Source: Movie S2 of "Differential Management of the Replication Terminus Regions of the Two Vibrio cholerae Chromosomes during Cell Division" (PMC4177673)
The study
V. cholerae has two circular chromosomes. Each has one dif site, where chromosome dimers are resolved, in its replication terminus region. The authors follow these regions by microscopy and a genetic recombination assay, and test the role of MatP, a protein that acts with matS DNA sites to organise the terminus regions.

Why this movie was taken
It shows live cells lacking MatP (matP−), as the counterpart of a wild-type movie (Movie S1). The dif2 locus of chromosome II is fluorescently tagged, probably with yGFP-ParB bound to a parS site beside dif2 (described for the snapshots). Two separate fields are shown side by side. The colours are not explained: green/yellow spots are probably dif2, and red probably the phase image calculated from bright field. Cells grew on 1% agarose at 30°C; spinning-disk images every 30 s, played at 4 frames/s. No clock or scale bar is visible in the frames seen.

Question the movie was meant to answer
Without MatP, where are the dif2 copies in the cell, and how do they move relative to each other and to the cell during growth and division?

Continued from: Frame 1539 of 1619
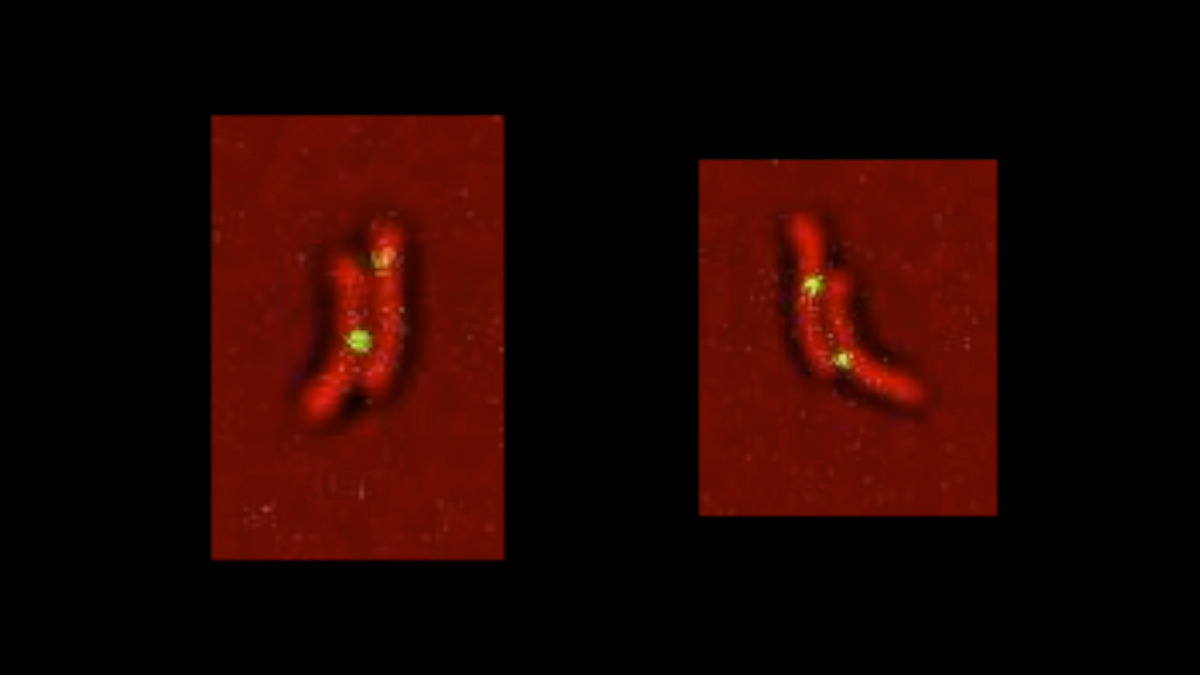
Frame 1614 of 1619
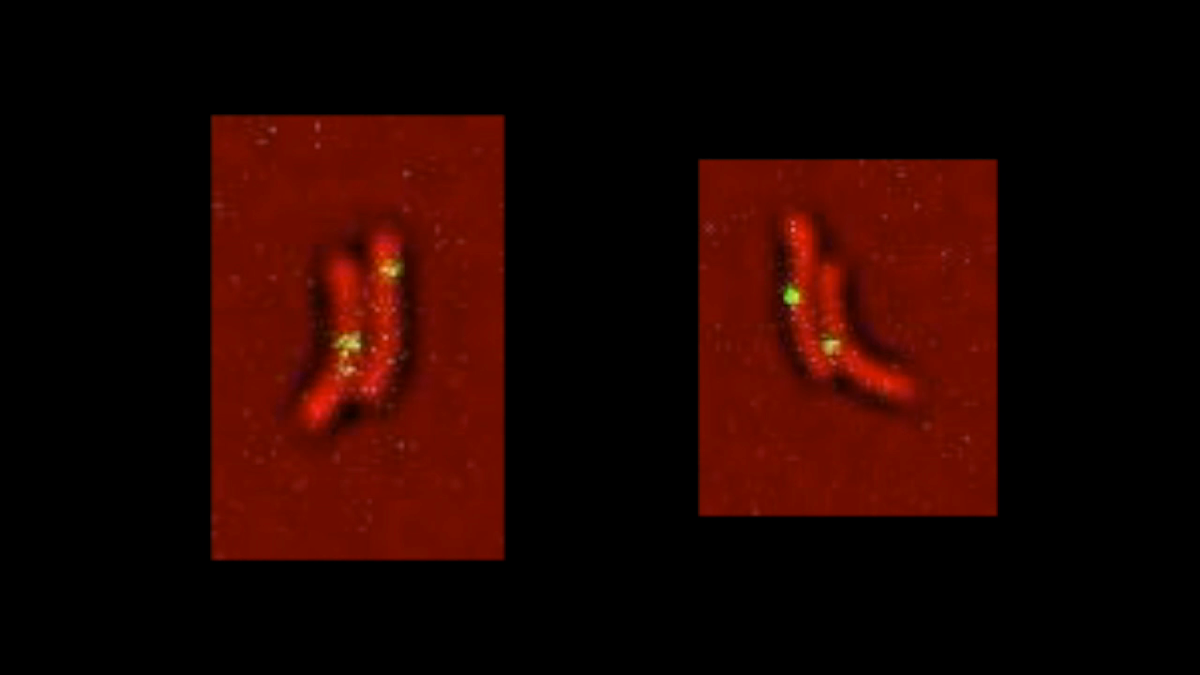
Three of the four cells now hold dif2 near midcell, and one is probably separating its sisters. In the left field's lower daughter, the compact focus first broadens along the cell axis and then looks double. For most of the last three minutes a weaker spot sits on its old-pole side, about a seventh of the cell length away, merging with it at times. The other three foci do not broaden in this way, so random grain is an unlikely explanation. Newly copied sisters parting and rejoining would do this, but the second spot is dim and the movie stops before a lasting gap opens.

In the right pair's upper daughter, dif2 moves to the outer edge and stays, advancing slightly to about halfway along; it dims, then ends bright. Its sister cell keeps dif2 near the middle. The left field's upper daughter still lags: its locus crosses to the outer edge, about a quarter of the way from the old pole.

No clear constriction appears. As the movie ends, dif2 has reached midcell without MatP, but only the two mother cells tested sister retention, and both had separated their sisters well before dividing.

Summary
*Vibrio cholerae* copies two chromosomes and must clear both termini from the division site, while dimer resolution needs sister dif sites near septal FtsK. Each 30-s image fills 7.5 frames, so a frame is 4 s of real time and the movie covers about 100 minutes. At frame 123, the left cell without MatP already shows two dif2 foci; the right has one midcell cluster. The left sisters come close again near midcell, but by frame 312 (about 13 min) both cells hold sisters in opposite halves. They then wander, sometimes to the poles, without reuniting. The left cell narrows at midcell from about frame 390–430 and splits near 583 (about 31 min); the right narrows from about 755 and splits near 1008 (about 59 min). Every daughter inherits one focus. Afterwards the loci are scattered: at an old pole, a new pole or in between. One visits midcell (about 1040–1160), loses it and returns after 1440; a second drifts there after 1320 and a third by the end. The fourth is about a quarter of the way from its old pole. In the last three minutes one midcell focus broadens and probably begins to separate its sisters.

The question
Largely answered for two cells. Without MatP, sister dif2 copies occupy opposite halves well before constriction and move partly independently, sometimes shifting together. When narrowing began they were about two-fifths (left) and two-thirds (right) of a cell length apart; just before splitting, about two-fifths and just under half. At division at most one copy lay near the septum. Movie S1 gives the contrast: wild-type sisters also part for a while, but they come back or stay near midcell. In three wild-type cells the gap was typically at most about 0.15 of a cell length when narrowing began, and in most cells followed to division both sisters typically lay within about 0.15 of a cell length of midcell. Loss of MatP therefore probably removes the return to, or hold at, the division site rather than allowing separation itself. This agrees with reports that MatP helps keep both termini at midcell until septation (PMC5353653). Two mother cells are few, and no daughter was followed to its own division.

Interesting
1. dif2 reaches midcell without MatP (1036–1156 and 1395–1614), but one cell lost it before returning. Replication or nucleoid reorganisation could bring it there, with MatP needed mainly to keep sisters together. Fairly sure of the arrival, unsure of the cause. Test: image dif2 with a replisome marker, and block replication initiation.

2. dif2 often lies toward the old pole: in the undivided right cell (669–708), and in three of four newborns for long periods. Wild-type newborns normally carry it toward the new pole (PMC4091711). Sisters that drift poleward before division would be inherited near old poles, so losing MatP could scramble chromosome II's orientation in the next generation. Fairly sure of the positions, unsure of the mechanism; loose DNA at the nucleoid edge or transient polar holding are both possible. Test: mark the chromosome II origin, nucleoid and old pole, and compare newborns with wild type.

3. Sister loci sometimes shift the same way along the cell (387–534, 534–582, 582–669), suggesting movement of the whole DNA mass. Low confidence: a few episodes in one cell. Test: track both sisters and a second chromosomal locus in many cells, then measure correlations relative to both cell ends.

